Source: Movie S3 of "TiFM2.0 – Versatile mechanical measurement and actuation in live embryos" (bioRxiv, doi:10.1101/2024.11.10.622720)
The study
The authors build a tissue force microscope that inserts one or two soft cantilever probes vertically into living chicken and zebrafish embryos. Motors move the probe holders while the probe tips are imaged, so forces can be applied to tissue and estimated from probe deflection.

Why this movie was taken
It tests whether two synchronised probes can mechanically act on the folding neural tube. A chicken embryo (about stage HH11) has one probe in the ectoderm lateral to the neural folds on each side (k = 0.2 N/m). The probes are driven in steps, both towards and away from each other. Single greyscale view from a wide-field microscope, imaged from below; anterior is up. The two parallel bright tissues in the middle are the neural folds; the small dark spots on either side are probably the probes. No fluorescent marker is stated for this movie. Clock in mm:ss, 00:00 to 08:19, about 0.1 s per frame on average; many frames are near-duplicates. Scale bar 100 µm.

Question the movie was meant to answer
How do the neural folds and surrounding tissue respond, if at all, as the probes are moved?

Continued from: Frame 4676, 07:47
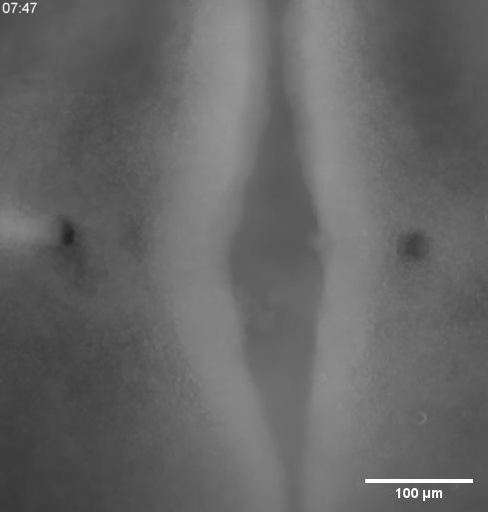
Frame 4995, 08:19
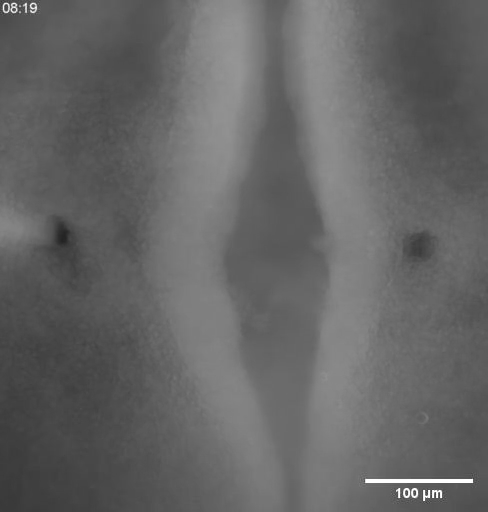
The folds keep creeping open under the held outward pull, and again most of the yielding is at the midline. The tips part from about 322 to 333 µm, fastest in the first several seconds and then slowing, with no visible step. Each moves about 5 µm, as does each fold edge, so the gap just posterior to the tips widens from about 86 to 97 µm while the ectoderm between tip and fold hardly stretches further. After the last step strained the farther ectoderm, the folds now supply the slow phase, probably by unbending as their cells and matrix rearrange; slow motion of the drive remains possible.

The anterior part of the opening widens by about 5 µm, but the folds stay close posteriorly, so opening remains regional. The pale patch shifts only about 3 µm with the farther fold, so it may be loosely attached. The dark, ragged area around the nearer tip stays about 25 µm wide, so its sudden broadening was not a brief flicker, and the probable tear there does not visibly run on. The recording ends under load, so how much the folds could re-close is untested.

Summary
The neural folds are two bending epithelial ridges joined to flanking ectoderm, so force applied laterally reaches the midline through that tissue. After a resting baseline (to 00:39), inward steps closed the tips from about 180 to 70 µm by 04:50. The ectoderm shortened, and the fold beside the nearer probe was indented against its neighbour. The folds were also pinched together along the axis: the stretch with no visible groove lengthened from about 10 to 160 µm, and the gap 150 µm posterior to the tips narrowed from 27 to 17 µm. Withdrawal (04:51) reversed about 80% of the tip closure within seconds, and the groove between the probes reappeared over the next 30 s, so the folds had not lastingly zippered. The posterior gap stayed narrow until the folds were pulled.

Outward steps from 05:21 parted the folds. The seam unzipped from about 05:54 to 06:55, a pale bridge-like patch let go of one fold, and by 08:19 the tips were about 330 µm apart around a lens-shaped gap nearly 100 µm wide. Fast steps followed by slowing movement suggest a viscoelastic tissue, probably with cells and matrix rearranging, although slow motion of the drive could mimic creep.

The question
The movie answers the question clearly for deformation and partly for mechanics. The folds and ectoderm respond in both directions. Pushing compresses the flanks, indents the nearer fold and pinches the folds together (00:49 to 04:50), largely reversibly between the probes (04:53, 05:21). Pulling separates the folds (05:23, 05:54) and holds them open regionally (06:55 to 08:19), while about 200 µm posterior to the tips the gap keeps its resting width. Tissue moves with the tips and its motion fades with distance, so the probes are mechanically coupled to it, at least until the ectoderm around one tip probably tears (07:47).

Force and stiffness cannot be read, because the holders are out of view. Recovery from opening is untested, since the movie ends under load, and this is one embryo.

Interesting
1. The anterior seam separates with smooth edges (05:54 to 06:55), leaving a small bump on one fold, whereas a pale patch more posteriorly is drawn into a band across the gap at about 06:29 and then parts from the nearer fold. In the chick spinal region, folds meet at separate "button" contacts with unfused gaps between (PMC13680966), so the bump and patch could be early, weak contacts. The patch could instead be extruded cells. Confidence is low to moderate. Optical sections with membrane, nuclear and adhesion labels, and comparing the pull needed before and after fusion, would test this.

2. Late in the pull, fast steps stretch the ectoderm, more on one side, whereas slow yielding occurs almost wholly at the midline (06:55 to 08:19). The neuroepithelium may relax more slowly than the ectoderm, perhaps by unbending at hinges. Confidence is low to moderate. Recording holder positions, tracking labelled cells in depth and inhibiting myosin would separate tissue creep from drive.

3. At the last step (07:47) the dark spot around the nearer probe broadens from about 18 to 27 µm with a ragged rim and stays so. The insertion hole has probably torn wider, which would limit how far the folds can be opened this way; a tilted probe is an alternative. Confidence is moderate. Withdrawing the probe and imaging the wound would settle it.

